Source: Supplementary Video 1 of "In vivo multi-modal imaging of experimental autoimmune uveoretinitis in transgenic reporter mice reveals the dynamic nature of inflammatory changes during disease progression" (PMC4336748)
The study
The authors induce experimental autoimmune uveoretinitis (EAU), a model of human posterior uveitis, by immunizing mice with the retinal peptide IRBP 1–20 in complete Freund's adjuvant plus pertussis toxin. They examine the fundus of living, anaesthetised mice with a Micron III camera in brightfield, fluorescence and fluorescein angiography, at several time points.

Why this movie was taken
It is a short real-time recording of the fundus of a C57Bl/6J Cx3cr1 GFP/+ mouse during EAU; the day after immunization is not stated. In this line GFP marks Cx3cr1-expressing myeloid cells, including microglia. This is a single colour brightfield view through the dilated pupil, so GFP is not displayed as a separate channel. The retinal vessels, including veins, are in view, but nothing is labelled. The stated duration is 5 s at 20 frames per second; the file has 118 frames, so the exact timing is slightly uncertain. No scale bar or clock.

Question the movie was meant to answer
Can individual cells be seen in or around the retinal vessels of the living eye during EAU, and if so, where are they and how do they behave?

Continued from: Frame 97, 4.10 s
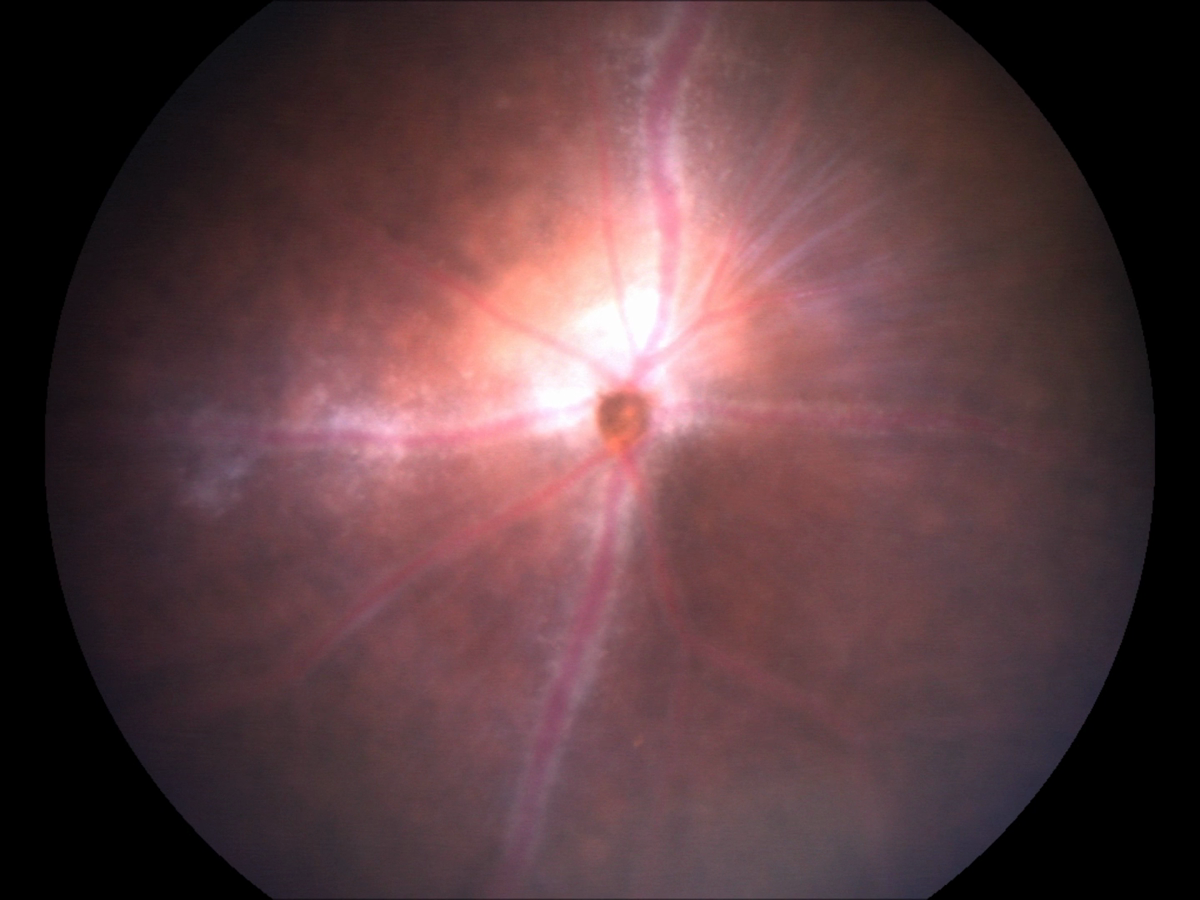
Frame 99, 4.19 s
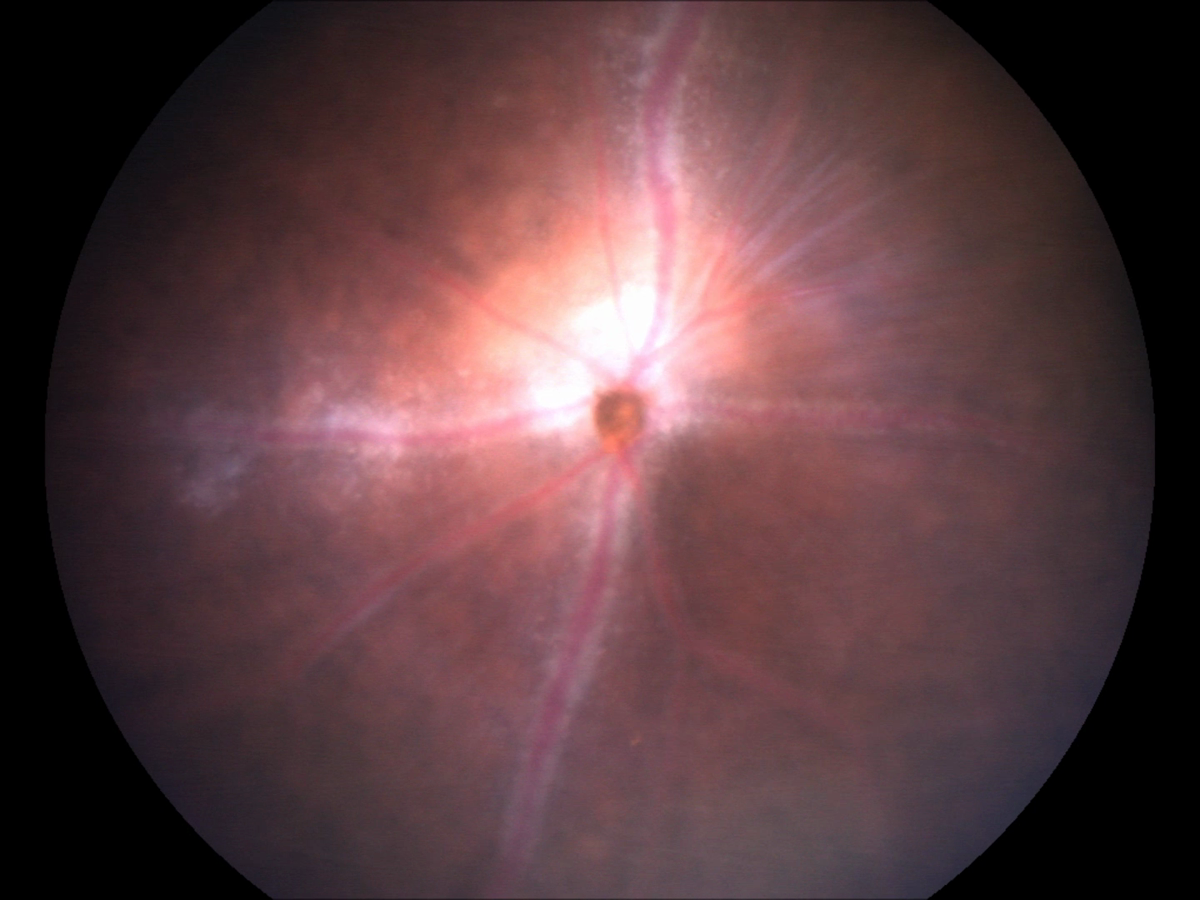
The probable arteries start to lose clarity again within 0.09 s of their shared recovery. The arteries up and to the left and up and to the right of the disc soften, and the one crossing the glare thins near the disc, while the large veins above and below barely change. At 4.19 s this fade is only partial, the falling part of the next beat.

Faint phases have come about every quarter of a second, near 3.74 and 3.97 s most recently, or about 240 per minute. That is slow but plausible for an anaesthetised mouse, since ketamine and xylazine give about 310 to 330 with wide variation (PMC13104790). The fundus also shifts slightly from side to side, but at only about half this rate, probably with breathing. The arterial change therefore does not simply follow that eye movement.

The specks in the tissue and the cloudy patch move only with the fundus. The cells rolling in the veins would cover less than a tenth of a column width here, too little to follow.

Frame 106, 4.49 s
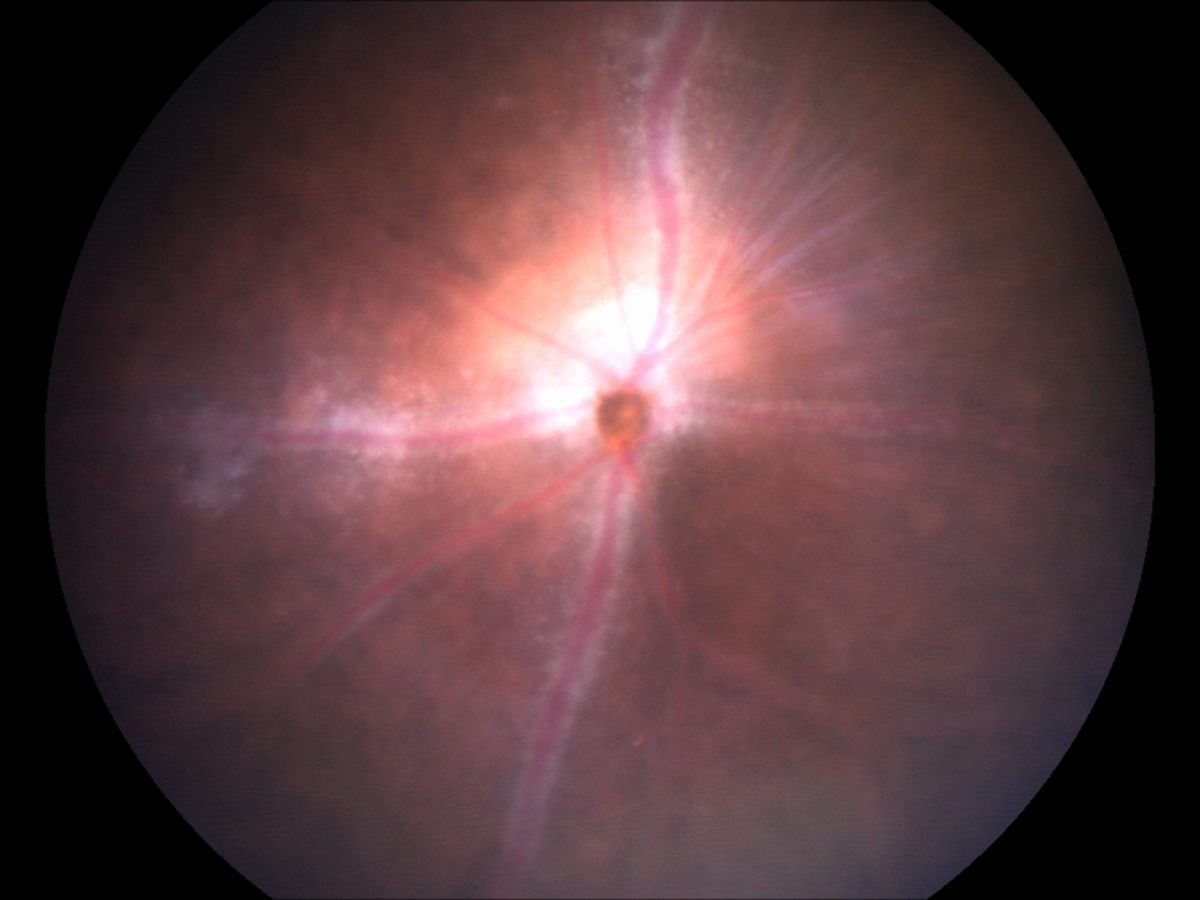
The probable arteries complete another fade and recovery. The artery crossing the glare above the disc is least distinct near the disc at about 4.23 to 4.27 s, then is traceable through it again by 4.36 s. Arteries on other sides also sharpen, while the large veins above and below barely change. By 4.49 s the arteries are fading once more. The spacing stays close to a quarter of a second, about 240 per minute, so a cardiac origin is the best explanation, through arterial filling or red-cell alignment.

In the veins, leukocytes roll on toward the disc, by about a fifth to a third of a column width in these 0.3 s. Blood itself must cross the same stretch much faster, so these cells are being slowed by the vein wall. The specks in the nearby tissue and the cloudy patch follow neither rhythm nor flow and keep their places, as expected of settled infiltrate outside the vessel.

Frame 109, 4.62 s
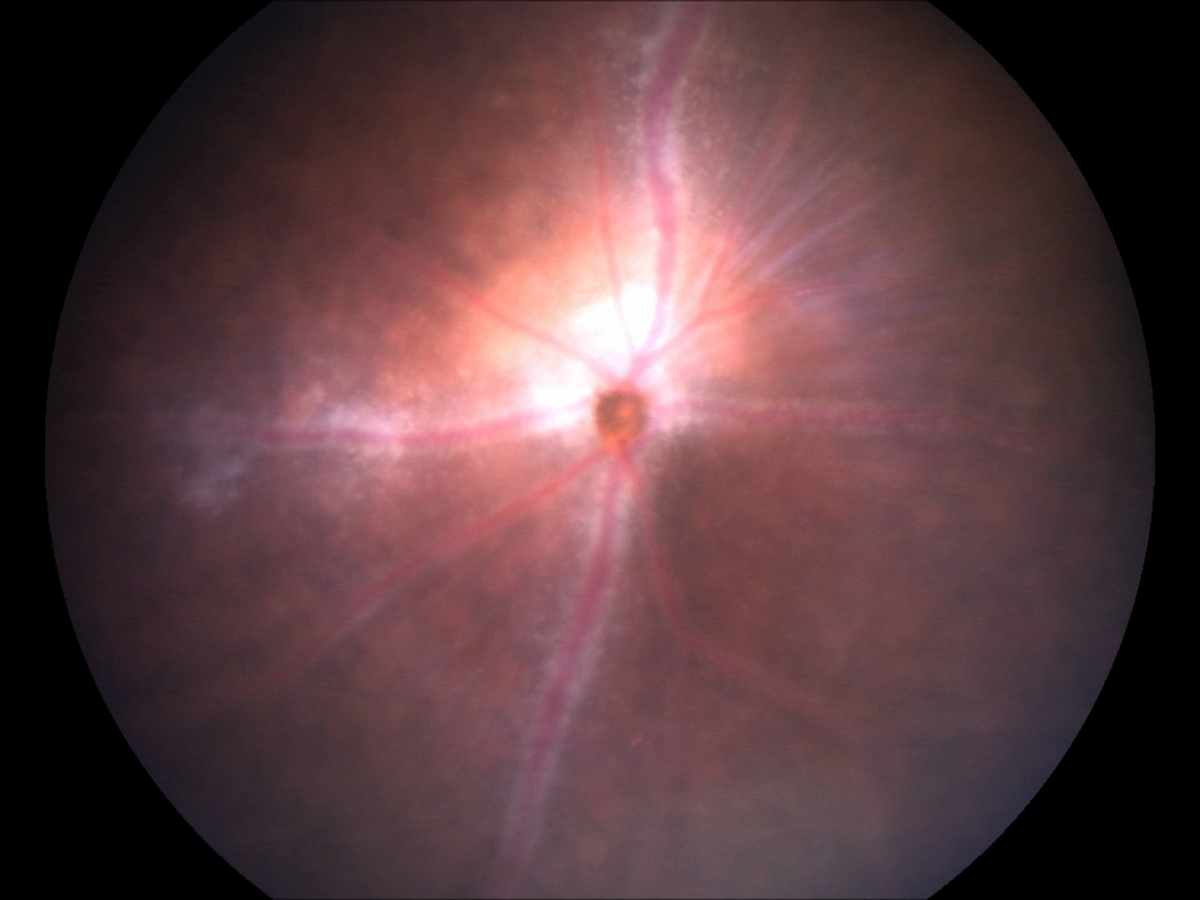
The probable arteries recover from a further faint phase. The arteries up and to the left and up and to the right of the disc, faint at 4.49 s, are strong again one frame later, and the artery below and to the right sharpens near the disc at about the same time, while the large veins above and below barely change. Faint phases have now fallen near 3.74, 3.97, 4.25 and 4.49 s, a quarter-second apart, in keeping with a heartbeat near 240 per minute. The steep return in a single step and the slower fade before it repeat the shape of the earlier beats.

Over this 0.13 s the rolling cells in the veins advance too little to follow one by one, about a tenth of a column width. The specks outside the veins and the cloudy patch hold their places.

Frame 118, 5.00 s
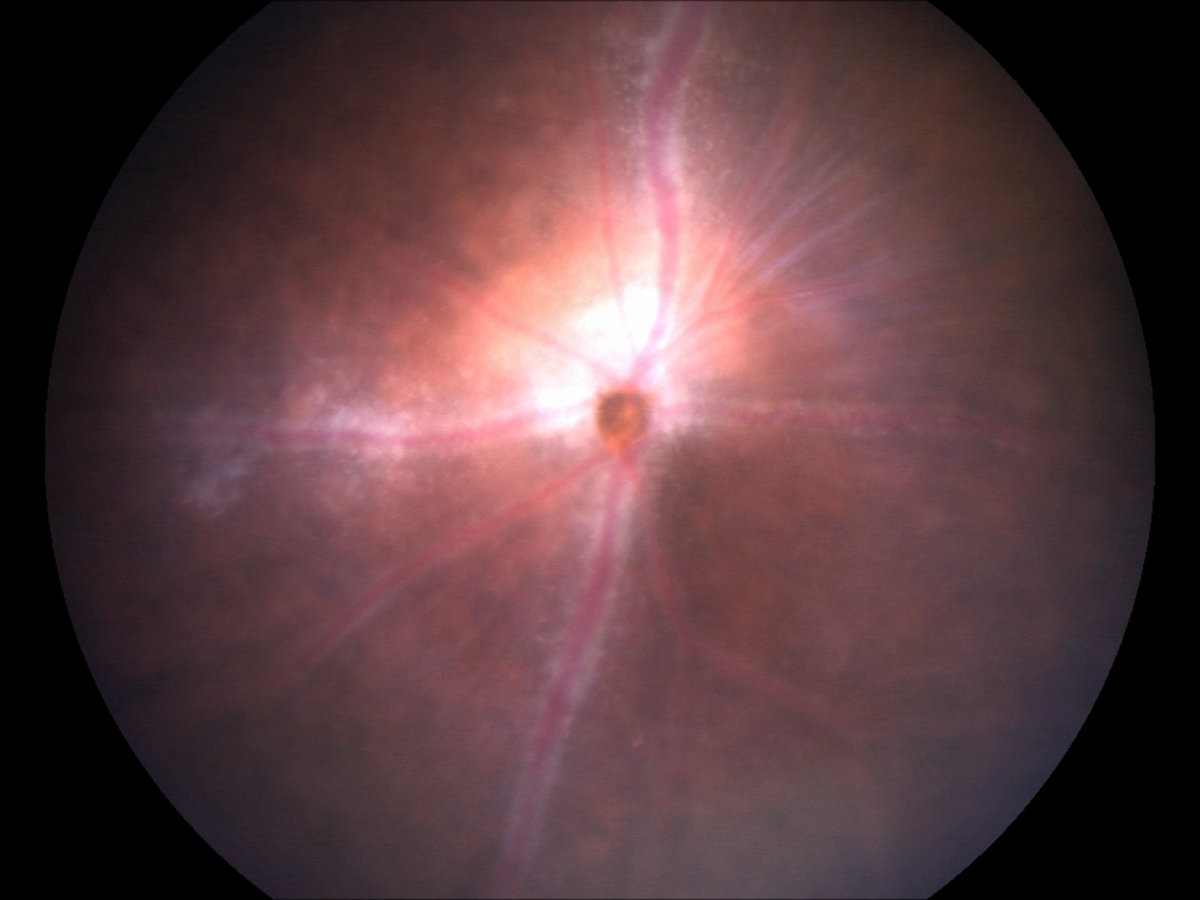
The probable arteries pass through one more fade and recovery and then enter another fade. The artery crossing the glare above the disc and the one up and to the left soften near 4.74 to 4.79 s, are clearer again by 4.87 s, and fade by 5.00 s. The artery below and to the right also pales at 5.00 s, whereas the large veins barely change. Two more faint phases about a quarter-second apart complete a rhythm of about 240 per minute that has run through the whole recording, so arterial pulsation is the best explanation.

In the veins, pale cells are still rolling toward the disc at the end. Over the whole recording they moved at about 0.4 to 0.8 column widths per second, always toward the disc and only in the veins. Outside the vein walls, fine specks have stayed in place throughout; leukocytes that have left the vessels, with oedema, are the likeliest source. The scene therefore holds two populations, one rolling inside the veins and one static beside them. Brightfield cannot establish their identity or Cx3cr1 expression, and free-flowing cells are too fast to resolve.

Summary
In EAU, IRBP-specific T cells enter the retina and recruit myeloid cells, leaving mainly through venules, where P- and E-selectin rise (PMC8745221). This eye shows that recruitment in progress. Pale, finely grained margins line the veins above and below the disc, a thinner one follows the right vein, and a cloudy patch surrounds the distant left vein, while the arteries look nearly bare. From about 0.4 s onward, pale specks in all four large veins can be seen to move steadily toward the disc, the way venous blood drains, at about 0.4 to 0.8 blood-column widths per second. That is probably 10 to 25 µm/s if the columns are about 30 µm wide, far slower than free-flowing blood. They are probably leukocytes rolling on activated endothelium. Specks farther from the vein and the cloudy patch kept their places, so they are probably extravasated leukocytes with oedema. Blood columns showed no lasting interruption.

The arteries, mainly those above the disc, faded and recovered about every 0.25 s from start to end, near 240 per minute. A heartbeat probably drives this through arterial filling or red-cell alignment. The fundus shifted at about half that rate, probably with breathing. A brief change in brightness and contrast of the whole picture from 0.21 to 0.30 s is not biological.

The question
Yes: individual pale specks, each probably one cell or a small cluster, can be seen in and around the veins. Inside the veins, along the walls and over the blood column, they roll toward the disc, for example from 0.56 to 1.37 s and from 1.75 to 2.39 s. One in the vein below the disc sped up near 2.1 s and was lost, as if it had let go of the wall. No such stream appears in the arteries or the tissue. Just outside the vein walls, other specks stay put from 0.00 to 5.00 s, clearest beside the vein above the disc; they fit arrested or extravasated leukocytes, although protein deposits or disturbed tissue could look alike. Five seconds is too short to separate crawling from stationary cells, and brightfield shows neither identity nor Cx3cr1 expression.

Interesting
First, rolling is confined to veins. In endotoxin uveitis, leukocytes also roll along major retinal veins but not arteries (PMC2569143). I am confident of the movement and its direction, and fairly sure that it is selectin-mediated rolling. Blocking PSGL-1 or P- and E-selectin while filming the same veins would test it.

Second, cells in the left vein, which runs through the cloudy patch, moved at about half the relative speed of those elsewhere, and more of its grains barely moved. Stronger adhesion or lower shear could explain this. I am moderately sure of the difference, despite uneven lighting, but not of the cause. Measuring blood speed in each vein, then staining flat mounts for ICAM-1, P-selectin and CD45, would test it.

Third, the arteries above the disc varied at 240 per minute, rising quickly and falling slowly, while the veins barely changed. I am fairly sure of a cardiac origin, less of the mechanism. Faster imaging with a simultaneous ECG would test it.

